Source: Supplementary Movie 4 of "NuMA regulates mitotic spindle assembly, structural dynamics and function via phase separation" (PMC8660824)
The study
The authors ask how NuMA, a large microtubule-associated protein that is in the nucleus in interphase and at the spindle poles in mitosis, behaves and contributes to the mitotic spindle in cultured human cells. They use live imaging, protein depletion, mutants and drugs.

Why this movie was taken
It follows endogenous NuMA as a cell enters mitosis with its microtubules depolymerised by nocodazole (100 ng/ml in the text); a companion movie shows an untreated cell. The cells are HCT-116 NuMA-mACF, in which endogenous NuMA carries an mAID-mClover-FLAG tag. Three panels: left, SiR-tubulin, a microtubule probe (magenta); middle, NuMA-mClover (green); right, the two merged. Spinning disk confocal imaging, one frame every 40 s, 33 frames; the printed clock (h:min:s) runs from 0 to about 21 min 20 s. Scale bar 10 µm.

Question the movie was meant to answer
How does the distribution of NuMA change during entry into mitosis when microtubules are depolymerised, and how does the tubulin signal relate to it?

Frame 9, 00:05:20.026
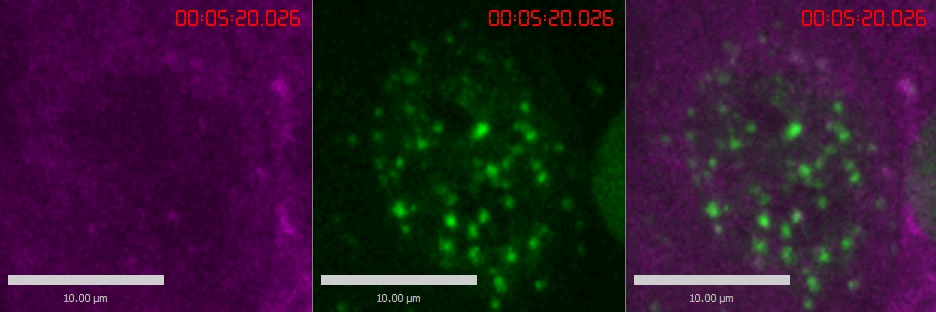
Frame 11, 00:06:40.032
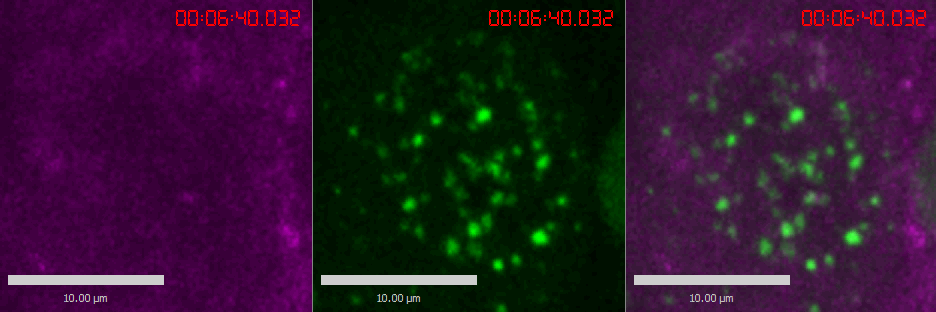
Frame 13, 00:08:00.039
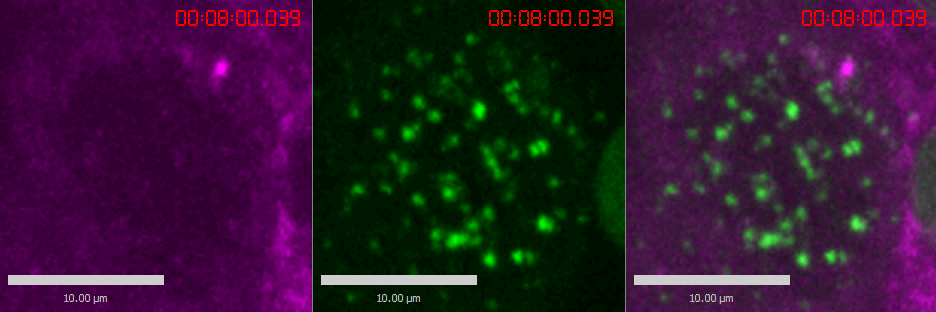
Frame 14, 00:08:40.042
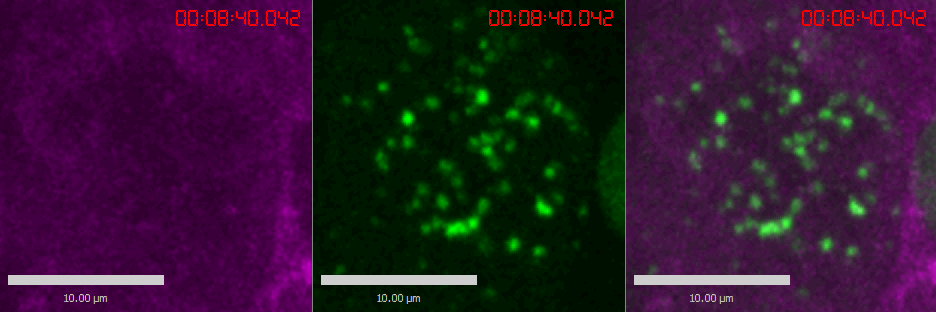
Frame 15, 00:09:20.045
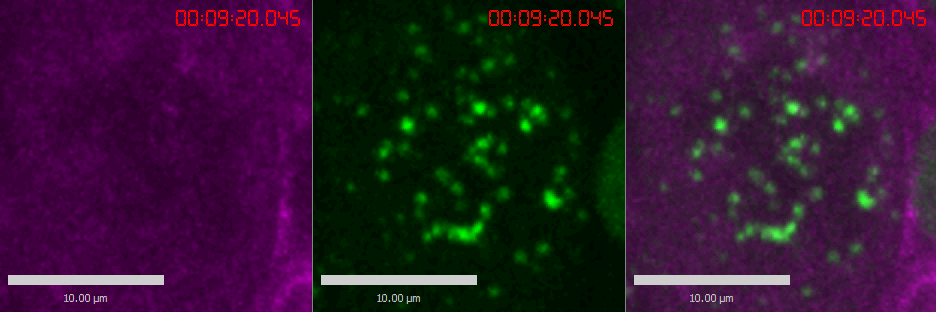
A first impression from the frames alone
Tubulin joins existing NuMA foci minutes later and ends as short streaks despite nocodazole. Seen: NuMA foci are bright and compact by 5:20-6:40, when few carry SiR-tubulin. The marked fraction then rises (notes: about 15% at 5:20, 60% at 10:40, over 80% at 21:20). From 14:40 the tubulin follows branched NuMA outlines, and at 21:20 it includes streaks of about 1 µm. Early foci of similar brightness lacked tubulin, so simple bleed-through is unlikely. Known: nocodazole at about this dose can leave short microtubules in mitotic cells, NuMA binds minus ends, and SiR-tubulin is taxane-based. Inference: NuMA foci may protect or promote short microtubules, or concentrate tubulin. Another option is that tubulin grows on kinetochore coronas that mature slowly when unattached and happen to lie beside NuMA.

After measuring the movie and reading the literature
Tubulin joins NuMA clumps minutes after they form
In one dividing human cell treated with a microtubule-destroying drug, clumps of the protein NuMA formed first and then slowly gained tubulin signal over about a quarter of an hour.

What causes the accumulation cannot be tested with this material: there is no chromosome or kinetochore marker, no taxane-free tubulin, and no NuMA removal in constant drug. What can be tested is whether it happens, and in this one cell it does.

When the cell enters mitosis in nocodazole, NuMA gathers into dozens of foci, reaching 90% of its contrast by 6:40. At that time 15-21% of foci exceed a local tubulin null, no more than the 11-28% seen before droplets formed. The fraction is 40% at 10:40 and 56-75% from 16 minutes, and channel correlation climbs from 0.13 to 0.73 while shifted images stay at or below zero. Onset is fitted at 7.5 minutes (6.2-9.6), so the onset lag may be only about a minute; half of the final contrast comes near 14 minutes. The first reader's percentages were too high. The rise also fluctuates between frames.

Bleed-through does not explain it: foci of equal NuMA brightness gain tubulin 3- to 10-fold. NuMA sharpness is steady, and neither cytoplasm nor the neighbouring cell brightens steadily. The final streaks are not confirmed: four thin objects in the last frame, none to two before.

Between 16 and 18 minutes, central foci carry twice the background-corrected tubulin of peripheral foci with equal NuMA, although both began alike. Against this, raw on-focus tubulin is equal, because the peripheral background is brighter, and the same foci are counted repeatedly. It remains a hint.

The authors already report the main event. Their text says tubulin was 'gradually loaded into the droplets', Fig. 2a shows this cell, and Supplementary Fig. 2a shows the same order in a HeLa cell. They favour partitioning; purified droplets do concentrate tubulin (text only). An alternative, which is inference, is that NuMA collects short microtubules formed near chromosomes: NuMA stabilises minus ends in vitro, kinetochores drive regrowth after depolymerisation, and tubulin foci form without NuMA at lower drug. The two readings are about equally likely on this evidence. NuMA as a promoter of nucleation is least supported, since the authors found acentrosomal microtubule formation normal without it.

None of the four extra movies opened combines nocodazole with SiR-tubulin, so repetition rests on one printed series. The finding is real but published; only a measured delay and an ambiguous spatial hint are added.

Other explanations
1. Partitioning of tubulin into NuMA droplets, the authors' reading (about 45%). For: in-vitro co-condensation, dependence on NuMA brightness, equal raw on-focus tubulin. Against: bright droplets sit near baseline for minutes; the corrected centre-edge difference.
2. Kinetochore/corona microtubules beside NuMA. It could supply polymer to NuMA; as mere neighbours with no NuMA association, <5%. For: growth near kinetochores in human cells (reviewed in PMC9323100), central bias. Against: maxima coincide within 0.2-0.26 µm. No marker, untested.
3. Taxane probe stabilising polymer or loading slowly: may contribute to either reading; no steady rise in cytoplasm or neighbour, but not excluded.
4. Bleed-through, focus drift, display scaling: <3%.

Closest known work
Nearest: PMC8660824 (source, opened): same cell, same gradual loading, shown in Fig. 2a. Left as new: only a measured delay and an ambiguous centre-edge difference, in 1 cell.
PMC11812572 (opened; only the abstract passage matched): NuMA binds and stabilises minus ends in vitro; not cells in nocodazole.
PMC9323100 (opened passages): kinetochore-driven regrowth after colcemid in Drosophila cells, with minus-end binder Asp; drug washout, not NuMA droplets.
PMC11471393 (opened passages): review of spindle condensates including NuMA.
PMC6959270 (TPX2), PMC9239687 (CAMSAP2): abstracts only; other proteins that co-condense with tubulin and nucleate microtubules.

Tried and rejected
Bleed-through, focus change and steady probe uptake tested and rejected; printed clock and scale bar avoided by blue channel and crop. Streaks as filaments: not supported before frame 33. Centre-first order: seen only after background subtraction. Early 15% positive foci: a pre-droplet baseline, not early loading. No individual focus was tracked, so the count is of focus-frames. One supplement page request failed. Correction to my first version: the fourth extra movie is Movie 7, not 9, and the matched-brightness rise is 3- to 10-fold, not tenfold throughout.

